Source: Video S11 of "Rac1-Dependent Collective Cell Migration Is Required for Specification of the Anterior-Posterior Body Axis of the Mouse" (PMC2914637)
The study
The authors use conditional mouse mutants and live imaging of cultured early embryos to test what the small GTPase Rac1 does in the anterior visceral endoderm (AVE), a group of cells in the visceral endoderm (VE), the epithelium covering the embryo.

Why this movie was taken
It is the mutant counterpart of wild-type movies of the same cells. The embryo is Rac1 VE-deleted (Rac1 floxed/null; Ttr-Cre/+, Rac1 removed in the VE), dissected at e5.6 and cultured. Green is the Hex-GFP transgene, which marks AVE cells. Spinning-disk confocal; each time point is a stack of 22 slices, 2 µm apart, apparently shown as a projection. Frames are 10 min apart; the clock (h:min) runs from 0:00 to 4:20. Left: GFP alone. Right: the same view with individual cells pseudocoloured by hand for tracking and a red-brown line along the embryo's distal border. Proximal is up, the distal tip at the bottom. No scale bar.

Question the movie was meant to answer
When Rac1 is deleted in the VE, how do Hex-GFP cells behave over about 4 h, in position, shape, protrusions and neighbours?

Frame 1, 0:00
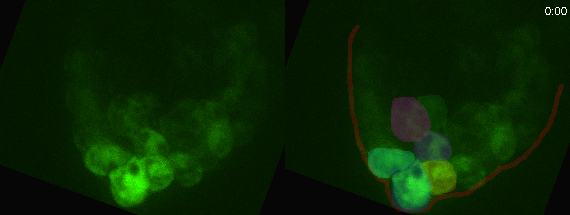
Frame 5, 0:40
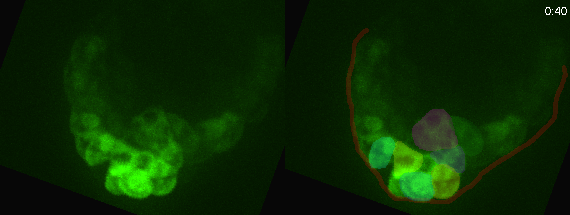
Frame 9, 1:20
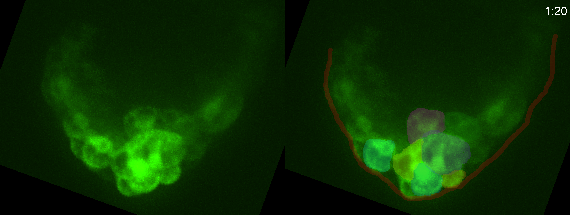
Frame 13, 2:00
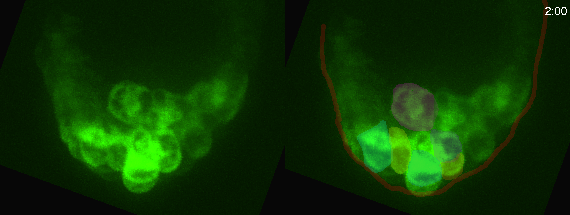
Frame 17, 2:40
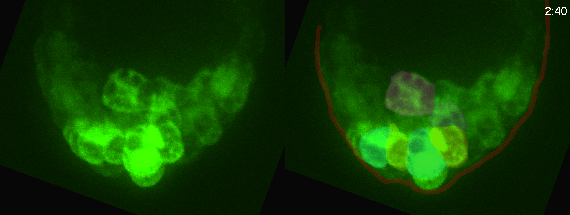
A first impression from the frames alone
Hex-GFP rises across stalled cells, and the flank cells become clearly positive on both sides. Seen: the tip saturates, and flank cells that are barely visible at 0:00 are distinct GFP-lined cells by about 3:00, especially on the flank opposite the tracked flank cell. The notes record at least a threefold rise in total signal, against about 1.4-fold in the wild-type and Rac1-null movies. Established: the AVE normally leaves the tip toward one side, and Hex transcription later falls as cells are displaced. Inference: cells held at the tip may keep Hex on, or a wider ring of VE may be switching it on because the inducing or inhibitory environment does not move away. Stable GFP accumulating, a changed focal depth, or dim cells simply crossing the detection limit are simpler explanations. A uniform fold rise would favour these, whereas a steeper rise in the flank cells would favour new expression.

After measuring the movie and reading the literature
Hex-GFP brightens overall in a stalled Rac1-mutant embryo
In the one mouse embryo available whose visceral endoderm lacks Rac1, the green reporter of anterior cells brightens over four hours (2.8-fold in the one flank cell followed and about 3.4-fold in the one central cell followed); the authors' Methods already say the transgene rises and saturates, and one of two normal embryos filmed the same way shows a nearly three-fold rise in total signal.

What cannot be tested comes first: Hex transcription was not measured, there is one VE-deleted embryo, and the tip clips from about 1:20, so tip against flank, the comparison the idea needs, is only possible with one unsaturated central cell.

The rise itself is real. The GFP panel doubles in mean grey level and saturated pixels go from 26 to about 2950, while background beside the embryo moves only from 24.7 to 26.5. Background-subtracted signal rises 3.8-fold: area 2.0-fold, brightness 1.9-fold. Both cells followed brighten: one right-flank cell 2.8-fold, one central cell about 3.4-fold, the latter from a mask that probably took in a neighbour early. The central cell also rises 1.7-fold in single sections over 1 h 50 min, so projection overlap is not the whole cause.

'Both sides' and 'newly positive' hold less well. The upper left flank nearly plateaus after about 1:10; the right rises late. One round GFP-lined cell on the right is plain at 0:00, lost, and back at 1:30, by eye, with unstable images there until then. A sharpness measure gave no trend.

By the same rule, total signal rises in three of three comparison movies: wild-type S2 2.7-fold, wild-type S1 1.6, Rac1-null S9 1.4. Brightness per area rises more in this embryo than in all three (1.9 against 1.0 to 1.3). The null embryo, also stalled, rises only 1.08-fold, so stalling alone does not predict it; optics, depth, stage and contrast differ.

Some results go against an ordinary reading. Fixed regions high on the right flank rise more steeply late than the tracked flank cell, and the one dim wild-type cell that could be followed stayed flat for over 4 h. Some new expression on that flank is not excluded.

The source Methods already say signal saturated late 'because the expression of the transgene increased', and Fig 7C shows the brightening. In wild-type live imaging the number of Hex-reporter cells also grows, and Hhex-GFP outlasts its transcript.

My conclusion, at about 70% and for this embryo only: reporter accumulation in cells already positive, exaggerated on the flanks by focus, growth and threshold crossing. Sustained transcription in stalled cells has no specific support. Hex intron RNA FISH at 0 and 4 h, in stalled and migrating littermates, would decide it.

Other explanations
A. Stalled cells keep Hex transcription on longer. For: more brightness per area than 3 of 3 comparison movies; Hhex is normally lost on lateral displacement. Against: 1 of 1 Rac1-null movie, also stalled, rises only 1.08x; GFP cannot report sustained transcription. Untested. About 10%.
B. More VE cells newly switch Hex on. For: late right-flank rise, 1 flat dim wild-type cell. Against: 1 of 1 tracked flank cell was already positive at 0:00 and not steeper than the central cell; left upper flank nearly plateaus after 1:10; the number of reporter cells also grows in normal embryos, so it need not be due to the mutation. About 12%.
C. Imaging alone (contrast, focus). For: unstable right flank up to frame 10; 'adjusted for digital contrast' in Methods. Against: constant background, smooth rise, single-section rise in 1 cell. About 6% as sole cause; a definite contributor.
D. General autofluorescence rise. Against: left upper flank plateaus while the right and centre rise. About 2%.

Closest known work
Nearest: PMC2914637 (opened; source) states the same rise in Methods. Left over: its size in this one embryo and the left/right difference, neither tied to a cause.
PMC5450328 (passages opened): wild-type Hex-tdTomato/Hex-GFP live imaging; the number of labelled cells expands during migration; longer GFP perdurance suggested. Same: Hex reporter population expands over hours. Differs: wild type, one-sided migration.
PMC11511681 (passages opened): Hhex-GFP perdures where Hhex mRNA has gone by 6.25 dpc. It shows why GFP alone cannot test sustained Hex; I saw no stalled-mutant comparison in the passages read.
PMC4216468 (passages opened): review listing AVE-arrest mutants including Rac1; cites Torres-Padilla 2007, whose title says the AVE arises partly by de novo gene expression (that paper not opened).
PMC6553843, PMC3042994, PMC3274502, PMC3060820: search hits only, not opened.

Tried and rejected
Gain or display step: none found. 'Steeper in the flank': not in the 1 flank and 1 central cell followed, but fixed regions high on the right flank do rise more steeply late; tip not measurable. Rank-matched folds: dim steeper than bright, also in wild-type S2, and clipping forces it; not used as proof either way. Outer-band profiles are unstable from frame 21, when debris reaches the right edge. A fixed window for the right-flank ring caught bright central cells; its loss and return is by eye only. Automatic pink mask failed in 5 frames and likely merged a neighbour early. Pseudocolour masks in wild-type S1 mix cells; only the dim trailing cell, flat at 20-31, is interpretable, and it goes against my reading. Flank sharpness did not rise with brightness (0.084 to 0.095, no trend), so focus is supported by eye and by correlation, not by this measure. S3 could not settle fold change.

